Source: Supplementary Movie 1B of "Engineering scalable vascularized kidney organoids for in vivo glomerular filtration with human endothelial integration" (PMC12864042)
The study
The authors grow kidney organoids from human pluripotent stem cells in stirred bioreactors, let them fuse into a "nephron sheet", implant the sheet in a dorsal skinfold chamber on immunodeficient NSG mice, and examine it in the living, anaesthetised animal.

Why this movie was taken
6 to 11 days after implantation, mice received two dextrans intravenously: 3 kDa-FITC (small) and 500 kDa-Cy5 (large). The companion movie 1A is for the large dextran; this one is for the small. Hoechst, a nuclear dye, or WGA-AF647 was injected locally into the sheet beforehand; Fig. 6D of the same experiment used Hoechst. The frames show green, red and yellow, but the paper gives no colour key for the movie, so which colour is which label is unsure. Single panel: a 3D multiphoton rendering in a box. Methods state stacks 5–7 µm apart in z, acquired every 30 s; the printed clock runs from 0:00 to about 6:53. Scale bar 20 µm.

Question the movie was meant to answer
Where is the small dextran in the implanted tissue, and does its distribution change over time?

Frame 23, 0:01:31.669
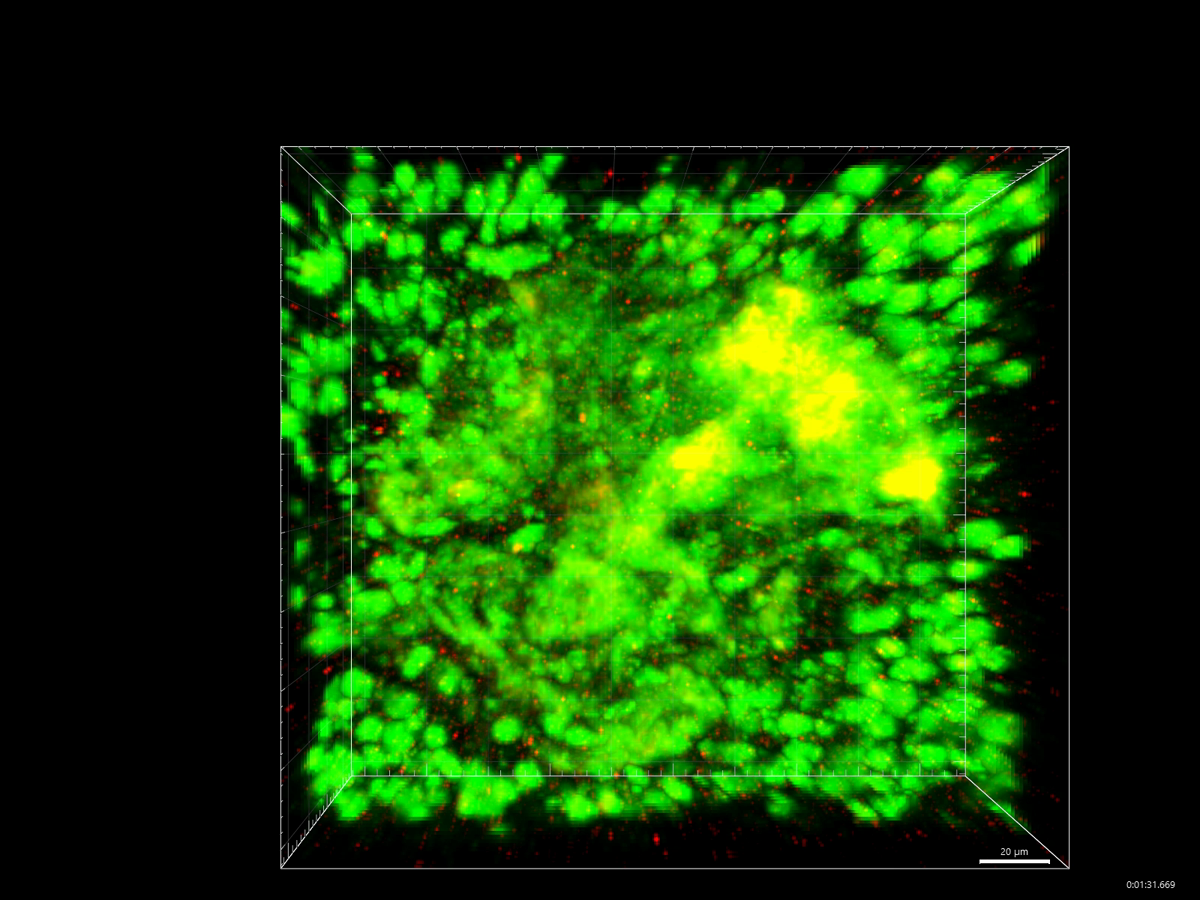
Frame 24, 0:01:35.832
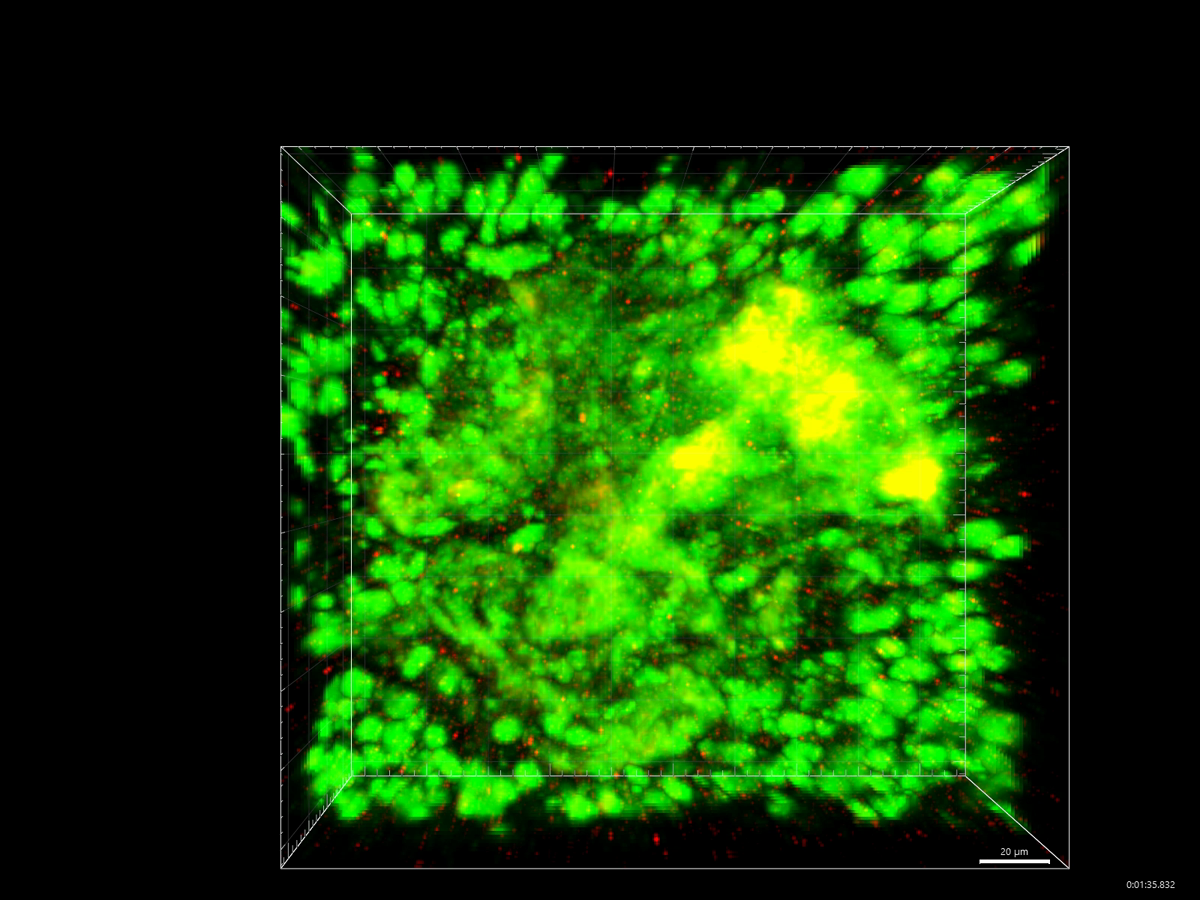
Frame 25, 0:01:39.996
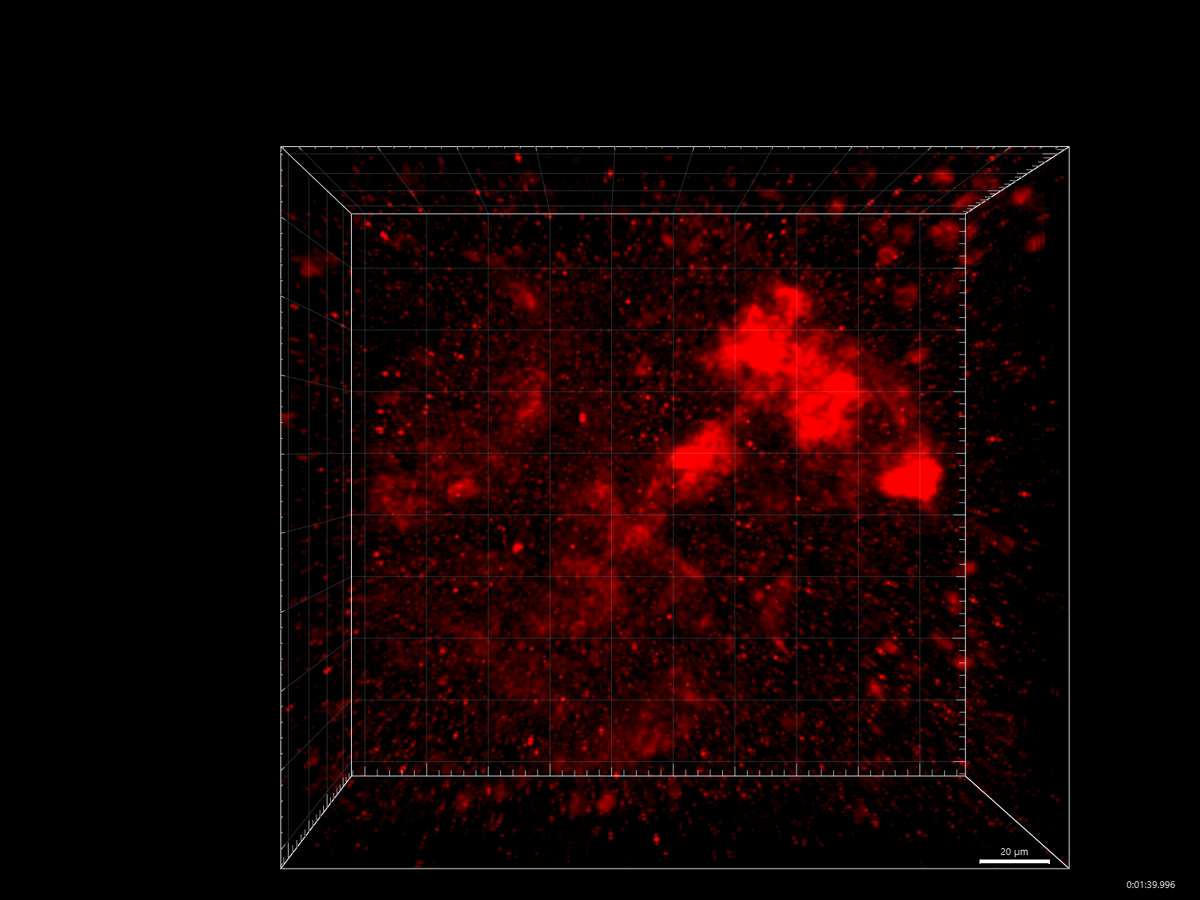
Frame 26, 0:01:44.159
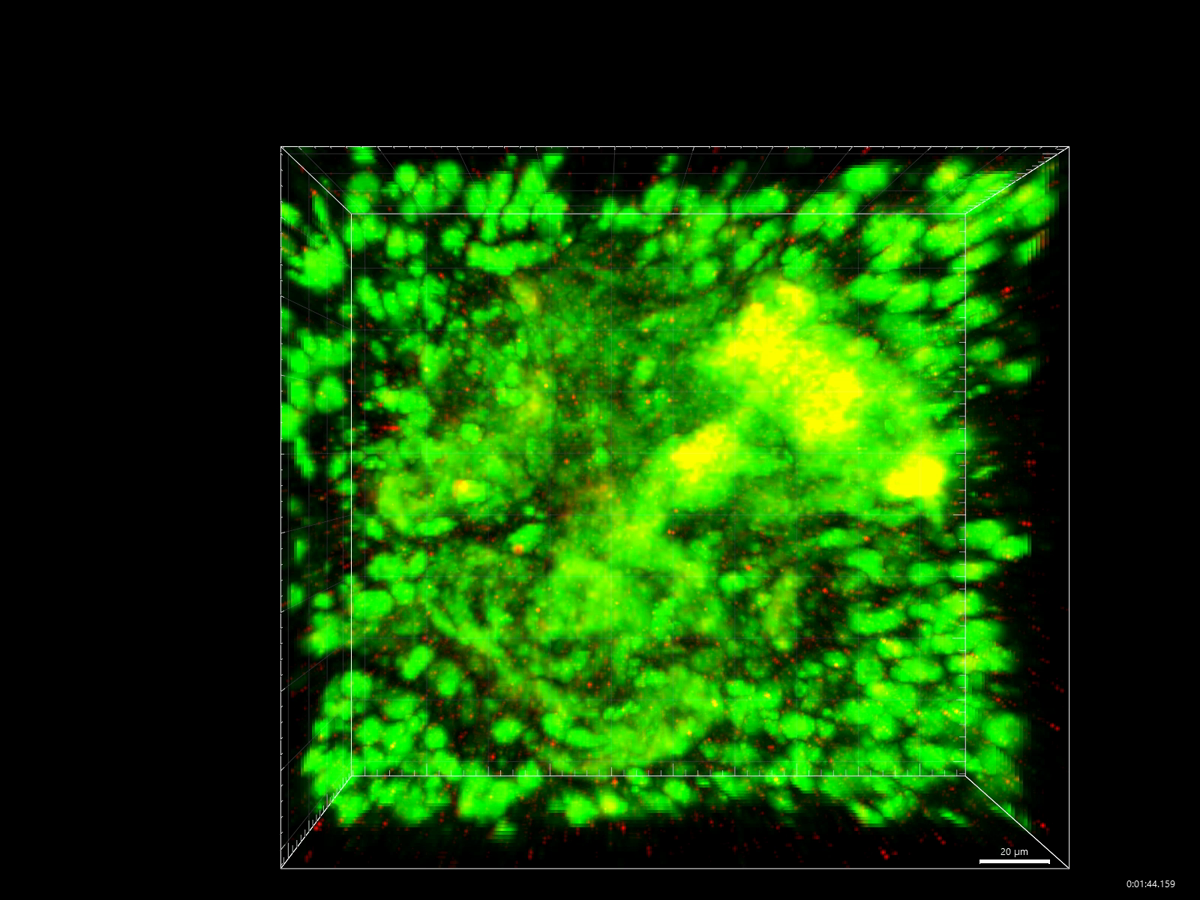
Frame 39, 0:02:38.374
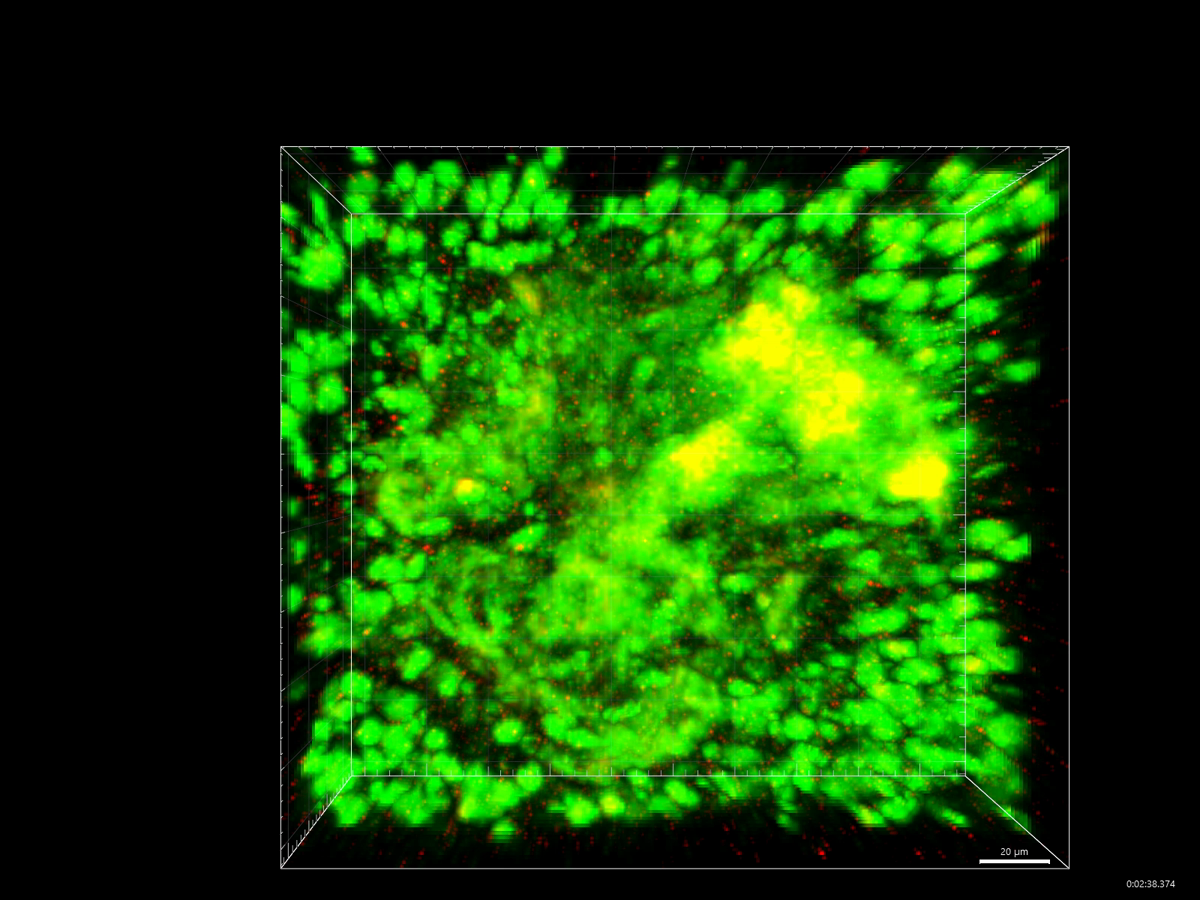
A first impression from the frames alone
A minority of nuclei progressively gain Cy5-channel signal while touching neighbours do not. Seen: a few nucleus-sized bodies begin to stand out around frame 23, are clearer in the second single-channel view (frame 41) than in the first (frame 25), and keep brightening to the end. My notes followed 117 nuclei; 14 rose nearly threefold on average and the rest were flat on average. Known: intact nuclei exclude large dextran, and illuminated Hoechst can shift its emission toward the red. Inference: a change in detector gain or uniform bleed-through should affect neighbours alike, so the selectivity suggests a difference in cell state, such as membrane damage, stress autofluorescence, or a different Hoechst load or light dose. If damage is the cause, imaging may be injuring cells during the recording and mimicking tracer uptake.

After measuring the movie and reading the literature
Some graft-margin nuclei brighten in the large-tracer channel
In one seven-minute recording of a kidney-organoid graft in a mouse, 40 of 183 nuclei followed around its edge grew about fourfold brighter in the channel used for the large tracer while the others stayed flat on average; the cause is untested, and a dye change under the laser, tissue drift and cell injury all remain possible.

First, what could not be tested: the cause. There is no raw stack, no Hoechst channel over time, no depth per nucleus, no control without dextran and no death marker, and this is one field in one recording. The cleanest available test, nuclei never saturated in green, went against a strong claim: only 2 of 56 rose.

The observation itself is real. The movie was meant to show a large dextran held in vessels while a small one spreads. In tissue around the nephron, 40 of 183 marginal nuclei slowly brightened in the large-dextran channel and 8 dimmed; in the centre 4 of 161 brightened and 11 dimmed; at off-nucleus points 1% rose. Risers climbed from about 19 to 79 grey levels over 13 volumes, the rest stayed near 17-22. Seeding nuclei at the start or end gives 25 of 168 and 52 of 197. The climb starts by frames 10-18, earlier than first reported, is graded rather than all-or-none, and is commonest at the right margin. Movie 1A shows it too but is the same recording; movie 2B has no time axis.

It is not a gain change: most nuclei are flat and the bright patch fades. Brightness in green explains only part: nuclei matched for green rose 14 levels against 56, and among 45 with flat green 10 rose and 1 fell. Yet clipping blunts this match, and the tissue drifts right and apparently toward the viewer, and risers that began unsaturated gained more green. Drift with bleed-through therefore stays at about 30%.

I favour, at about 40%, a slow light-driven change in Hoechst emission. Hoechst lies in marginal nuclei of this field (Fig. 6D), and converted Hoechst can emit in red (PMC6392149). Patchiness from unequal load, depth or dose is inference, and no paper I read shows it under these two-photon settings. Injury during imaging, about 20%, would give patchiness but I saw no death morphology. Entry of intact 500 kDa dextran into nuclei is least likely.

The paper does not report it in the passages, Figs 6-7 or Supplementary Figs 7-9 that I viewed; Fig. 6D has a few faintly pink nuclei without comment. What is new is small: a known kind of dye or imaging problem, probably, in a new setting. In this movie, red over marginal nuclei should not be read as tracer without a Hoechst-only control.

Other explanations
1) Drift into better focus or excitation plus bleed-through, exaggerated by display clipping: about 30%. For: the view expands about 5.5% and shifts about 15 px right; risers start greener (fraction by green tercile 0.05, 0.18, 0.21 forward) and gain green; only 2 of 56 never-saturated nuclei rose; area above green 150 grew 1.23x against 1.11x forward, though 1.02 against 1.02 backward. Against: 38 of 40 risers could be matched within 12 levels of start and end green; matched nuclei rose 14 against 56; among 45 nuclei with flat green that started below 240, 10 rose and 1 fell, although only 3 of those 10 stayed clear of saturation (<245).
2) Injury or death during recording, letting in dye or Cy5-bearing material or raising autofluorescence: about 20%. For: differences between nuclei, steady gain, some ring-like bodies. Against: no shrinkage or blebbing seen in the enlarged examples, no death marker; intact 500 kDa dextran should not fill a nucleus (established knowledge).
3) Uptake by particular live cells: about 5%. Red overlies nuclei, but 5-7 um sections cannot exclude cytoplasm.
4) Noise, gain step, compression: under 5%; null positions rise in 1%.
Selectivity alone does not show a cell-state difference, as the first reader inferred: depth, load and dose can differ between nuclei adjacent in projection.

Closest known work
Nearest, opened in passages: PMC6392149, Hoechst 33342 in nuclei photoconverts and mimics a rising label; notes red emission. Same: dye, nuclei, false rise. Differs: 405 nm laser, cultured cells, green channel. 
PMC4246133 (opened in passages): Hoechst 33258 converts to a green-emitting form with UV dose or peroxide. Differs: UV, fixed cells, green. 
Not opened, search openings only: PMC11468280 (Hoechst toxicity in live imaging), PMC8988037 (kidney intravital review).
Left as new: only the observation that a minority of nuclei at the edge of one graft field gain signal in the far-red tracer channel during two-photon imaging. Seven searches found no such report.

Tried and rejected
Gain or render change: rejected, most nuclei flat and patch falling. Channel mixing in the display: rejected, frame 25 (red only) matches frame 24 in red (r 0.997). Speckle: rejected by median filter and by the off-nucleus null (27 of 2,760). Seeding bias: forward and backward seeding skew counts (9 and 3 fallers), so mid-volume seeding was added. Separate onsets: not claimed; half-rise times 71-380 s but noisy. Dependence on initial red: weak (AUC 0.66, 0.56). Depth: not measurable; beyond-back-frame proxy 0.16 vs 0.13 forward, 0.32 vs 0.16 backward. Drift: not rejected; never-saturated nuclei (2 of 56) give the unclipped test too little power.

